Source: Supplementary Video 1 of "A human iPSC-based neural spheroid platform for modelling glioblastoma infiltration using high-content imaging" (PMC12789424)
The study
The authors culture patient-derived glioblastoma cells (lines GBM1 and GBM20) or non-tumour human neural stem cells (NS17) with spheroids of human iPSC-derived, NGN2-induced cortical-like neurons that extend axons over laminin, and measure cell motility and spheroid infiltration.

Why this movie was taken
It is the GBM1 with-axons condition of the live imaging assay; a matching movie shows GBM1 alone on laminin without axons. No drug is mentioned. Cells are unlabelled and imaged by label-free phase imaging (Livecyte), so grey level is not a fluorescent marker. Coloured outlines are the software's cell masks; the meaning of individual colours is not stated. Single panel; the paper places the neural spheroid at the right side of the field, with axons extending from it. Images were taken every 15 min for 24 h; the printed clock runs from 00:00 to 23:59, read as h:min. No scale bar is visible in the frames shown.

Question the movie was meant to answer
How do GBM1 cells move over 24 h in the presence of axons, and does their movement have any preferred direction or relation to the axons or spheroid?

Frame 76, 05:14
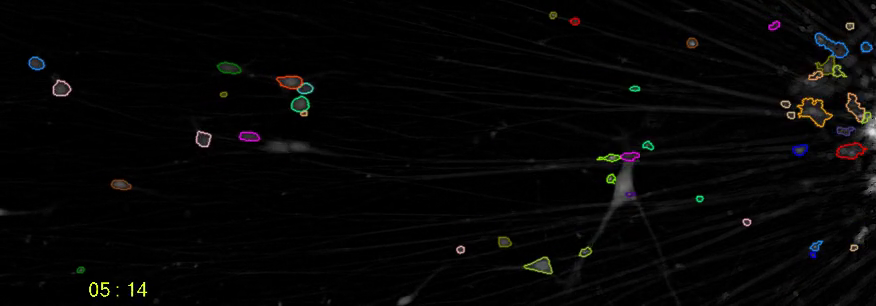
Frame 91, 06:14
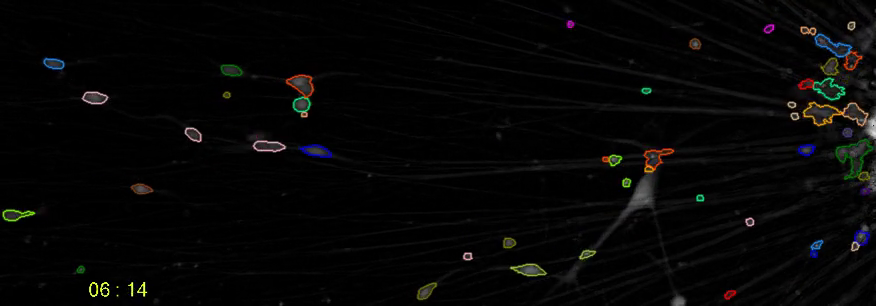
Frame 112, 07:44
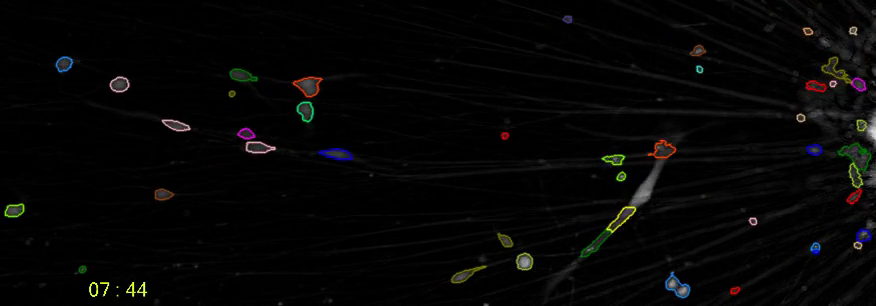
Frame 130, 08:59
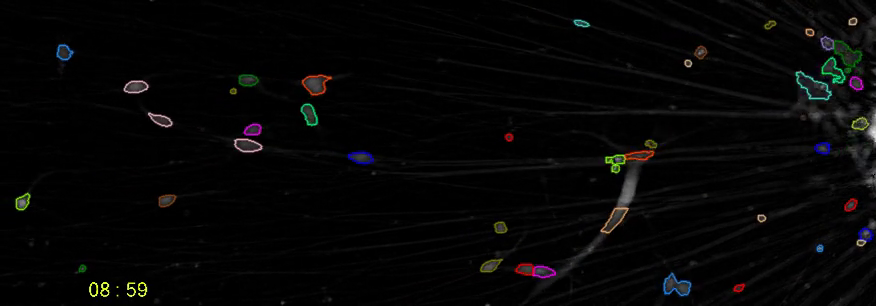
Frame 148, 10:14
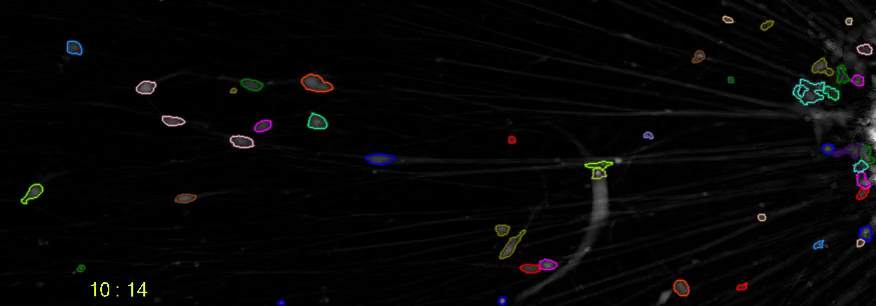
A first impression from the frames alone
The axon mesh appears to be strained by the large cell and to recoil when it lets go. A small axon-level object beside the large cell shifts toward the spheroid as the cell's upper end does (to about 06:44). It reverses and moves outward while the body and arm sweep outward (to about 18:59), then returns inward after the arm leaves the bundle (after 18:14). A second mark by the cell's spheroid side stays almost still until about 19:00, then also moves inward. Over those last five hours both shift roughly 1.5-2 times as far as two axon marks nearer the spheroid. The notes treat axons as guides for cells and the mesh drift as spheroid-driven. Here one adherent cell may load the mesh reversibly, so it could change the paths of neighbouring cells. Alternatively, the first mark may sit on a side process of the large cell itself.

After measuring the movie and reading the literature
Large cell drags specks; mesh strain unproven
Two specks beside one large cell move in and back out with it, but 11 of 18 speck tracks around the cell keep creeping toward the neuron ball during the outward sweep, so the cell seems to drag things locally rather than strain the whole axon mesh, although the few tracks in the lower part did move outward.

Force, tension and cause cannot be tested in this file, and repetition could not be scored: no comparable large cell was seen in sampled frames of the other two axon movies, and the automatic search missed the known cases. What follows is one cell in one movie.

A large unlabelled cell lies across a fan of human axons, travels toward the neural spheroid until about 07:00, sweeps outward for roughly ten hours, then lets go of the upper bundle. The first reader saw a speck copy this path and proposed that the cell strains the axon mesh, which recoils on release.

The speck's path is real. After removing repeated frames and constraining the track by eye, M1 goes from x=593 to 627, to 564 at 18:59, then to 590. A second speck, S1, does the same on a smaller scale: 558, 594, 562, 574.

The mesh reading is only partly supported. During the outward sweep 11 of 18 speck tracks near the cell move inward and 7 outward, one of these being S1. The split is by place. In the upper part 11 of 12 tracks other than S1 move inward, which speaks against a coherently strained sheet. In the lower part all 5 move outward, and regional drift there falls to about zero, which speaks for some load. Whether those five lie on axons or on the cell's arm was not checked, and one lower mark, low663, stays inward. Two marks nearer the spheroid also pause.

For the two specks, local drag fits best. S1 moves outward at 1.5 px per step within 12 px of the cell and not at all beyond 30 px, though distance and time are confounded. M1's early large moves happen at the cell's edge, and when a thin side process beside it largely disappears from view at t53 it is 11 px further out. Against this, M1 moves outward as fast beyond 30 px as at 12-30 px, and S1's correlation of 0.83 with the cell is nearly matched by remote marks once lags are allowed. A faint tether is inferred, not seen. Neither speck began as part of the cell.

No clear recoil followed. M1 returned at 1.15 and S1 at 0.40 px per step, against -0.02 to 1.17 for the middle 80% of 15 other marks.

The paper text read and Figs 2 and 3 do not address axon displacement; Methods was not read through. The nearest paper opened, PMC5478281, concerns axon tension and zippering in explants.

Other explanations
(a) Reversible loading of at least part of the mesh, about 27%. For: 5 of 5 lower tracks outward; lower-region drift stalls during the sweep and at x560-640 is +0.40 afterwards; teal and R1 pause; lower axons sway sideways over a wide span. Against: 11 of 12 upper tracks other than S1 inward; mark low663 in the lower field stays inward (+14, +7 px in t28-44 and t44-58); x560-640 lower tracks were already outward in t14-28 (-0.50, n=3); M1's 5-point slopes from t76 (1.75, 0.95, 1.91, 0.81 px/step) show no fast decaying recoil.

(b) The specks are parts of the cell or beads on its process throughout, about 10%. For: M1 beside the process at t52; faint dots remain afterwards. Against: M1 and S1 are present at t0 at 593,165 and 558,174 with the cell centre at 622,250, and both stay behind when it leaves.

(c) Spheroid-driven change of drift or stage drift, about 5%. For: drift varies with time and sway reaches x=720. Against: marks move opposite ways at the same time.

(d) Mask switching or mistracking, about 3%. For: the automatic tracker left M1. Against: raw frames show one object through most of the path.

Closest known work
Nearest paper opened: PMC5478281 (passages), mouse olfactory explant axons. Same: radial axon network on a planar substrate, axon tension, external pulls, explant contraction pulling on the outgrown network, a travelling ensheathing cell outlined in its Fig. 1. Differs: the passages read concern axon-axon zippering, not a crossing cell that displaces specks or axons. Left as new: only the description of one large cell moving specks, and perhaps some lower axons, among human axons.
Listings only, not opened: PMC4699001 (zippering model); PMC12557527 (cell traction on deformable fibre arrays; synthetic fibres); PMC5809563 (U251 on suspended nanofibres; no axons); PMC10999686 (force made by axon bundles).
Six searches gave no listing that describes a single cell dragging specks or axons in a neurite mesh; a limited search.

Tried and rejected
My first count of 12 inward and 6 outward was wrong; the printed list in a check gives 11 and 7. Free-running tracking of M1 jumped to the bundle at about t34. Track L2 merged with S1 at about t57-60 and is not used. The blue mark's automatic track before about t56 follows cell edges (a check against). Ridge tracking of sideways sway gave implausible jumps where the cell crosses, e.g. x=620 at 198, 178, 201, so amplitudes are not quoted. The automatic reversal search lacked a working positive control. A uniform distance-decaying strain field was looked for in the velocity map and not seen: signs are mixed.

